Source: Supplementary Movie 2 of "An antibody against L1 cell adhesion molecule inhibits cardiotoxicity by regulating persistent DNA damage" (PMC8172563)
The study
The authors examine how radiation and doxorubicin affect vascular endothelial cells and the heart, and what the adhesion molecule L1CAM does in this, using human endothelial cells (HUVECs), mice and patient tissue.

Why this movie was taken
It is one of three conditions in a co-culture test. HUVECs were transfected with control siRNA, irradiated with 10 Gy and, 48 h later, placed with human iPSC-derived cardiomyocytes; this dish was filmed after 5 days of co-culture. The other two movies show non-irradiated HUVECs and irradiated HUVECs given L1CAM siRNA. Single panel: a grey transmitted-light image with red signal overlaid. The methods say the HUVECs were labelled with the tracking dye PKH26, so red is probably that dye, but no label in the frames confirms it. Cardiomyocytes are not separately marked. Beating was measured over 1 min according to the methods; the frame interval is not stated, and no clock or scale bar is visible. Many of the file's frames are repeats.

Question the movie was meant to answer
Is there contractile motion in this co-culture, and if so where, how often and how regularly?

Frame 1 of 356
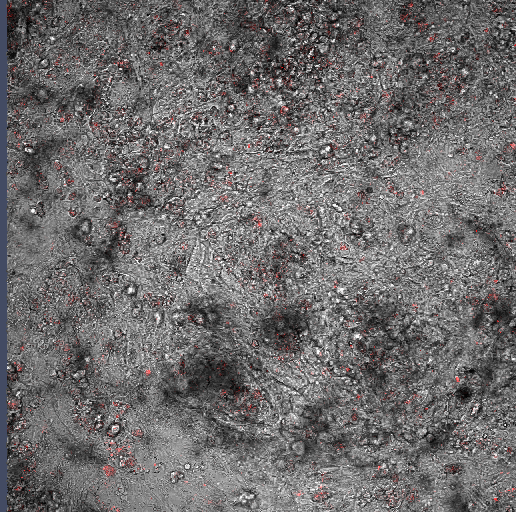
This dish pairs two human cell types that share the work of heart muscle. iPSC-derived cardiomyocytes normally fire spontaneously: each action potential lets calcium in, the sarcoplasmic reticulum releases more, sarcomeres shorten, and gap junctions pass the excitation on so that connected cells beat together. Endothelial cells do not beat, but in other work they support cardiomyocytes through signals such as nitric oxide and neuregulin-1. After irradiation they can become senescent, inflammatory or mesenchyme-like. These HUVECs received 10 Gy and control siRNA, so their L1CAM response should be intact, and the test is how well cardiomyocytes beat beside them.

After five days the cells form a crowded, uneven layer. Several thick, dark mounds rise out of focus, with elongated cells or matrix fibres running between and around the larger ones, while other patches are thin and smooth. The probable PKH26 signal is scattered as puncta, as expected if the membrane dye has been internalised into vesicles; it could also mark debris or dye passed to neighbours, so it does not outline each HUVEC. Scattered rounded, refractile cells may be loosely attached or dying. The mounds are plausible cardiomyocyte clusters, but nothing here identifies them, and one still frame cannot show whether anything contracts.

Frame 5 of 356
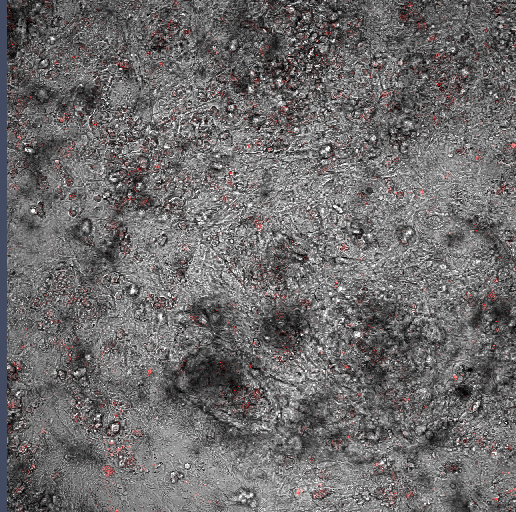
The cell layer around the large mounds has deformed, most simply explained by cardiomyocytes shortening and pulling their neighbours inward. Tissue below the middle mound moves farthest, by roughly one small rounded cell's width, up toward the gap between the middle and largest mounds. The largest mound looks more compact, with a sharper curved margin, and the fibre-like band along its lower edge has shifted and changed focus, so the tissue probably moved in depth too. Cells and a bright dye spot on the mound's far side shift toward it from the opposite direction, while cells in the thin area beside it hardly move. Convergence from opposite sides argues against drift of the whole dish. The stillness of the sheet farthest above the mounds says less, because the image is probably built up line by line and that part may have been recorded before the pull began.

If this is a beat, calcium-triggered actomyosin shortening in the sarcomeres would supply the force, with adhesions and matrix carrying it to cells that need not contract themselves. That supports the earlier guess that the mounds contain cardiomyocytes, though without a marker they remain unidentified. One displacement without a recovery does not yet establish beating or its rhythm, and the dye's changing speckle is not evidence of cell movement.

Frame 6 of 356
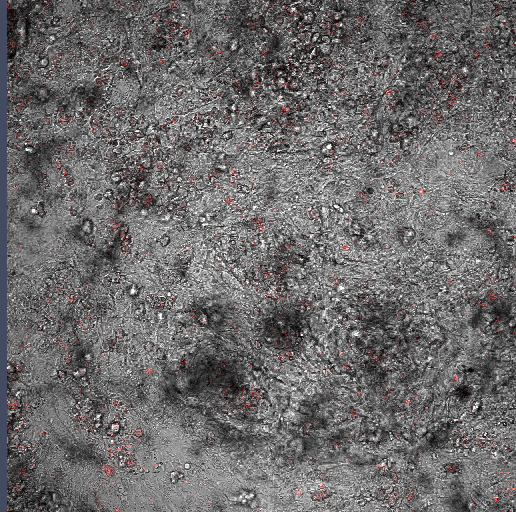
The tissue around the large mounds has begun to ease back, while the sheet above them is seen fully displaced. The largest mound has recovered about two thirds of its shift, and the tissue below the middle mound about a third. The curved margin and fibre-like band that were crisp have blurred again, which fits cardiomyocytes pumping calcium back into the sarcoplasmic reticulum while the stretched layer recoils. The side of the largest mound with the bright dye spot is only part-way back, so a completed beat is not yet shown.

The sheet above the mounds has moved down toward them by most of a small cell's width, so the pull reaches well beyond the mounds. This need not be a wave spreading outward: with each image probably scanned line by line, the sheet is recorded earlier in the beat than the mounds, and both may have contracted together. The crowded region farthest from the mounds moves the opposite way, away from them. A single inward pull does not explain that, so a second contracting area probably lies there or beyond the field. In other hiPSC-cardiomyocyte sheets, contraction starts from multiple sites (PMC7511828). Cells in the thin area stay almost still, against sliding of the whole dish. Whether the sheet contracts itself or is dragged is not resolved.

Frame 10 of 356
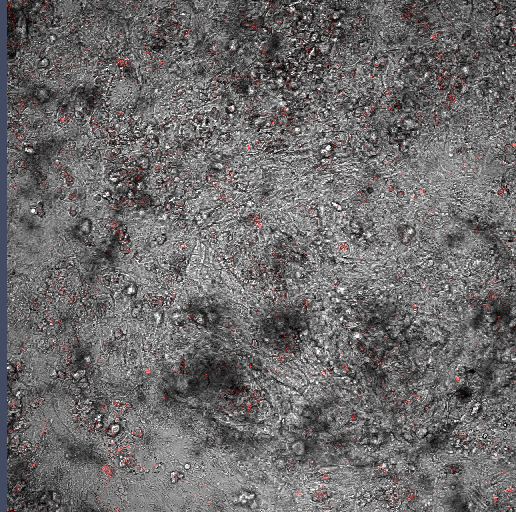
The tissue around the mounds now appears to relax, giving the first inward-then-outward movement in the notes. The dye spot beside the largest mound, previously drawn toward it, has moved back outward. Rounded cells farther out on that side move the same way, and a cell on the smaller mound above moves farther still. Dye-bearing material above the mounds shifts up and outward, while cells in the thin area below the largest mound barely move. Such spreading in several directions fits release of a local pull better than drift of the dish.

Cardiomyocytes probably drive this by returning calcium to the sarcoplasmic reticulum, so cross-bridges detach and stretched cells and matrix recoil. Fibre-like strands between the mounds and a smooth patch above them have come into focus, suggesting that the layer also moved in depth. The sequence supports one contraction and at least partial relaxation, but not yet a repeated or regular beat, and HUVECs may simply be carried along.

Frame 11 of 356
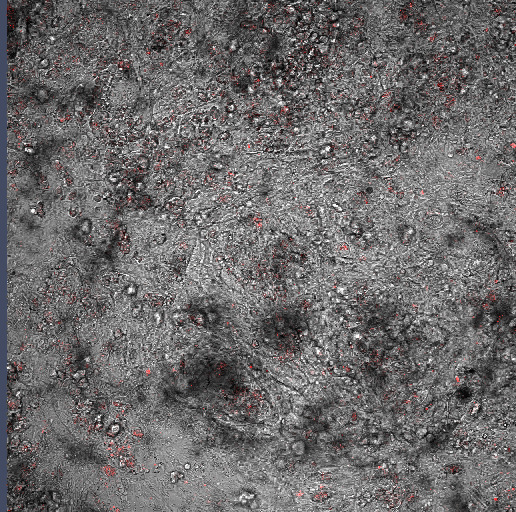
The tissue has finished relaxing and lies where it was before the pull, so one complete beat is now shown. The mounds, the sheet above them, the dye spot beside the largest mound and the cells in the thin area all match their starting positions to within a few hundredths of a small cell's width. The part of the layer farthest from the mounds, which was still slightly displaced, has now closed that last gap. A stop part-way through recoil would have left a residual shift, and none is found. If cardiomyocytes drove the pull, most of their cross-bridges have probably detached, and elastic cells and matrix have carried the layer back without visible slippage.

Fibre-like strands in the sheet and along the largest mound's lower edge have become crisper without matching sideways movement near the mounds. The layer may still be settling in depth, but image compression could also alter this texture, so displacement is the better evidence of contraction. No second inward pull is visible yet, so a repeated beat and its regularity remain unshown, and the frame interval needed for a rate is unknown.

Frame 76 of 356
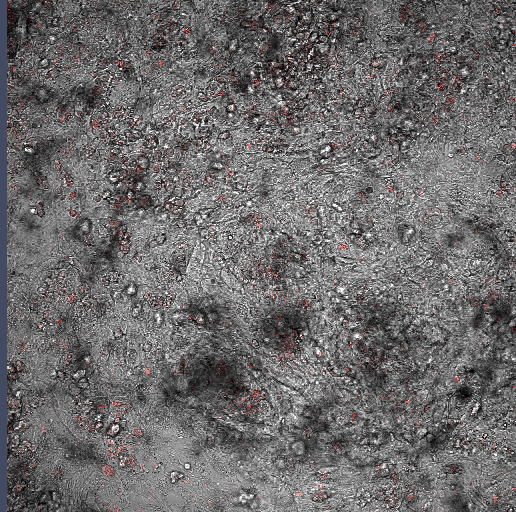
The co-culture has kept beating and is now between beats. Since frame 11 the tissue has contracted and recovered five more times, with peaks near frames 18, 33, 45, 56 and 71, and each time the mounds' surroundings are drawn in and then released. The spacing is 11 to 15 frames, and this scatter is about what the repeated frames alone would produce, so the cardiomyocytes are probably firing at a steady pace rather than irregularly. The latest contraction spans frames 68 to 73, and by 76 the layer is still.

The dye spot beside the largest mound, the sheet above and the cells in the thin area have returned to nearly their earlier positions, and the mounds keep their outlines. The layer has neither detached nor shortened visibly, as expected if resting calcium falls low enough between beats to free most cross-bridges, while adhesions and matrix hold its shape. Dye at the lower edge of the middle mound is becoming more conspicuous. That alone does not show HUVEC movement, because a small focus change could do the same. Beats per minute still cannot be given without the frame interval, and nothing here isolates the irradiated HUVECs' effect.

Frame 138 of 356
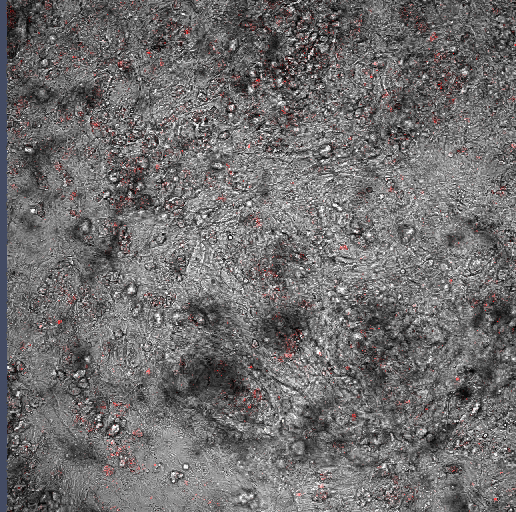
The tissue continues to contract and recover at an even spacing, with peaks near frames 83, 95, 106, 118 and 133 since frame 76. In the last of these, between frames 129 and 131, the largest mound becomes more compact, its lower fibre-like band sharpens and the tissue below the mounds shifts up toward them. At frame 133 the mounds are already easing back while the sheet above is still fully displaced, an order that follows from recording the image line by line. By 135 the layer is nearly restored, and at 138 it is at rest. A rounded cell in the thin area barely moves during the beat, again arguing for local shortening rather than drift. Cardiomyocytes probably drive this through a brief calcium release followed by reuptake, with passive recoil from stretched cells and matrix.

The compact, sharp-edged state accompanied the first pull as well, so it is a usable sign of contraction at the mound. Resting positions of the attached tissue match those at frame 76, so repeated loading has left no visible lasting shortening or detachment. The rounded cell creeps slowly sideways, as a loosely attached cell might. The rhythm, counted in frames, looks regular; its rate in time remains unknown.

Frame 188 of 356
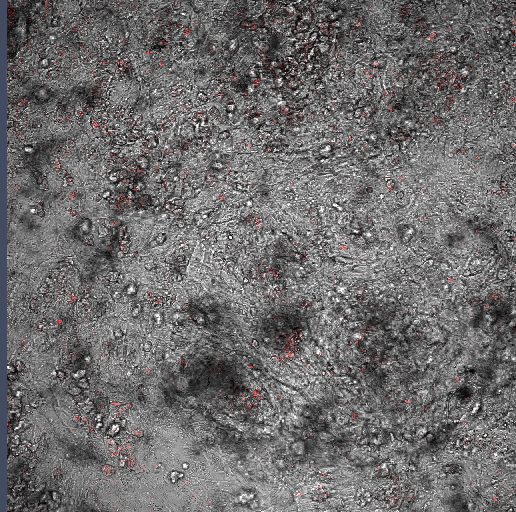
The tissue has contracted four more times since frame 138, with peaks near frames 145, 156, 168 and 181, and each beat has the same pattern of motion. In the last, tissue below the mounds is already starting to move by frame 178. By 181 the largest mound is more compact, its lower fibre-like band has changed focus, and the smooth patch above has lost its crisp edge. At 183 the mounds are nearly restored while the far side of the layer is still recoiling, and by 185 all of it is at rest. The rounded cell in the thin area shifts far less than the layer around it, which keeps the pull local.

The repeatable direction and size of the displacement suggest that each activation recruits the same coupled cardiomyocytes. The movement occupies only a few frames with quiet on both sides, as expected if a brief calcium rise is followed by reuptake and elastic recoil. Attached tissue returns to its positions at frame 138, so there is no visible sustained contracture or detachment. The peaks are 11 to 13 frames apart with none missing, so pacemaking looks steady here. This does not show whether the irradiated HUVECs have altered its rate.

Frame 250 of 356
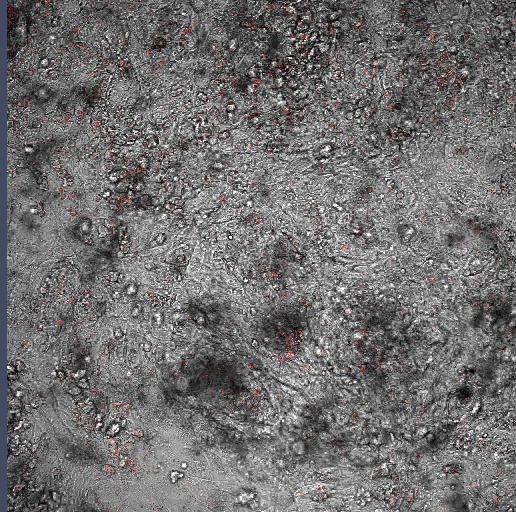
The cardiomyocyte-like tissue keeps the same cycle, beating five more times since frame 188, near frames 193, 205, 216, 228 and 240. In the last, the layer rests at frame 238. By 241 the largest mound has a sharper, more compact margin, and the tissue below the mounds has moved up toward them by about a small cell's width. At 243 the mounds are largely relaxed while the sheet above is still strongly displaced, and by 245 the layer is close to rest, where it stays through 250. The rounded cell in the thin area hardly moves during the beat.

The size and direction of the pull match those of earlier beats. The shortening is therefore reproducible, although displacement does not measure force or calcium handling and cannot exclude fatigue. Calcium reuptake and elastic recoil, the probable causes of recovery, bring the attached layer back each time to nearly its form at 188, with no lasting contracture or detachment.

Peaks remain 11 to 12 frames apart, with no skipped beat and no clear slowing, so the pacemaker appears regular over this stretch. This says nothing by itself about the irradiated HUVECs' influence.

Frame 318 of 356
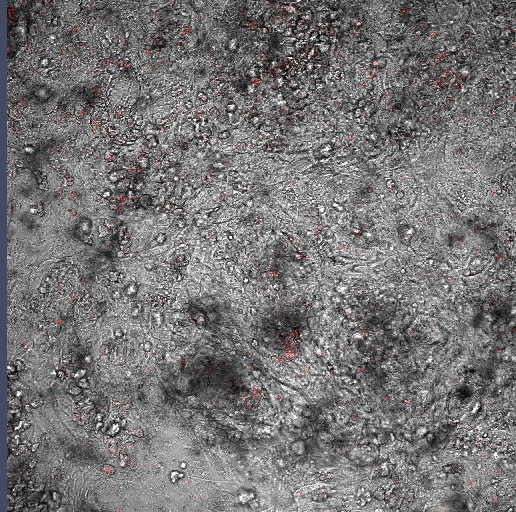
The tissue is still contracting and relaxing at an even pace, with six beats since frame 250, peaking near frames 255, 265, 276, 290, 301 and 315. The peaks are 10 to 14 frames apart, and repeated frames account for most of that scatter, so there is no sign of slowing. In the last beat, the layer is at rest at frame 306. By 311 the largest mound has tightened to a sharper margin and the tissue below the mounds has been drawn up toward them. At frame 315 the mounds are relaxing but the sheet above is still at full displacement, because its lines are probably recorded earlier within each image. The layer is nearly restored at 316 and quiet at 318. The rounded cell in the thin area barely moves with the beat.

During the pull, the strands between the mounds and a cell on the smaller mound lose focus together, then return, and the smaller mound slides sideways in step. It is therefore mechanically linked to the larger ones, either dragged through matrix or contracting with them through gap junctions; motion alone cannot tell which.

Mounds and strands settle close to their earlier resting places, so the attachments have probably survived many loadings without visible remodelling or contracture. Dye is more prominent beneath the middle mound and weaker in other patches, so its distribution is not fixed.

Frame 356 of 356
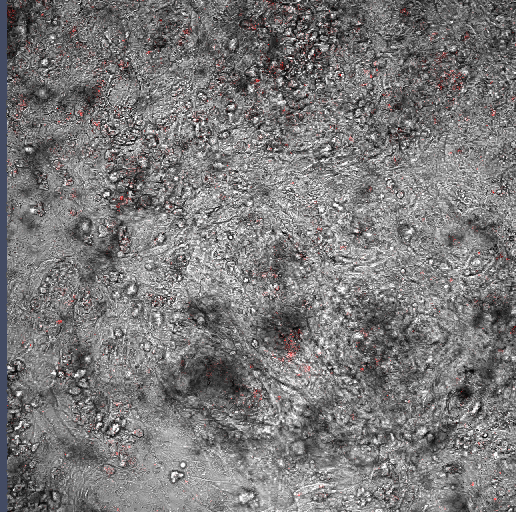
The co-culture ends the movie at rest, just after another beat. Since frame 318 it has contracted three more times, with peaks near frames 326, 338 and 350. In the last, tissue below the mounds is already moving at 348, the whole layer is displaced at 350, the sheet above is still returning at 351, and by 355 the attached tissue is still. The cardiomyocyte-like tissue is probably between activations, with cytosolic calcium low and few cross-bridges attached.

Over the movie, contraction draws tissue from opposite sides toward the large mounds, reaches most of the field, and recovers each time without visible detachment or contracture. The crowded region farthest away moves outward instead, so a second contracting area probably pulls it. The tissue beat 29 times, about 12 frames apart, with similar displacement at the end and the start and no skipped beat. Firing is therefore regular within the precision that repeated frames allow, although displacement does not measure force or calcium handling. The unknown frame interval leaves the rate in time open, and whether irradiated HUVECs with L1CAM intact impair beating can only be judged against the other two dishes.

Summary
Cells in and around thick mounds, probably iPSC-derived cardiomyocytes, contract together and pull on the surrounding sheet. Calcium-triggered sarcomere shortening would supply the force, and matrix and adhesions would spread it to HUVECs that need not contract. The tissue beat 29 times, from frames 5–6 to frame 350, about 12 frames apart. Only 150 of the 356 frames are distinct images, so each cycle is sampled about five times.

At each beat, tissue on opposite sides of the large mounds converges on them. Tissue below the middle mound moves farthest, by about a small cell's width. The crowded region farthest from the mounds moves away from them, probably pulled by a second contracting area. The layer seems to move in a wave from one side to the other, but that order matches line-by-line recording of each image and appears in the other two dishes too. Tissue near the mounds and the sheet above contract nearly together once this is allowed for.

After each beat the attached tissue returns almost exactly to its resting position, with only slight creep over the movie and no visible contracture or detachment. Beat displacement is similar at the start and end.

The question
Contractile motion is clearly present; frames 1–11, 128–138 and 306–318 each show a full pull and recovery. It reaches most of the field, is strongest below and above the mounds, and is almost absent in the thin area beside the largest mound. The rhythm is regular: beat-to-beat intervals vary by about 3–4%, including a slight quickening from about 12.7 to 12.0 frames, and no beat is missed. The movie answers "how often" only per frame: if the file spanned the methods' one minute, the rate would be near 29 per minute, but no clock confirms this. Over the same number of frames, the non-irradiated dish beats about 32 times and the irradiated dish given L1CAM siRNA about 37 times. If their frame intervals are equal, this dish is slowest, but one field per condition cannot establish an effect of irradiation or L1CAM.

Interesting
Dye signal at the lower edge of the middle mound roughly doubles from the first frames to the last, while the total across the field falls by about a third and the spot beside the largest mound fades. The underlying structures stay in place, and 29 beats is probably too short a time for HUVECs to migrate there. A slow change in focus or mound height, together with bleaching, is more likely. Confidence is moderate. Z-stacks with a genetic HUVEC label would test it.

Two tissue areas pull in different directions at nearly the same time. They could be one electrically coupled sheet with several contracting sites, as in other hiPSC-cardiomyocyte sheets (PMC7511828), or separate groups linked mechanically. The shared timing is well supported, its cause is not. Fast calcium or voltage imaging, with a gap-junction blocker or cuts between areas, would separate them.

Movement fills a little under half of each cycle, and the tissue shortens faster than it relaxes. The remaining rest suggests that the pacemaker interval, rather than delayed relaxation, sets the beat rate. I am moderately sure of the proportion and unsure of the cause. Fast timed calcium and motion recording, with and without pacing, would test it.

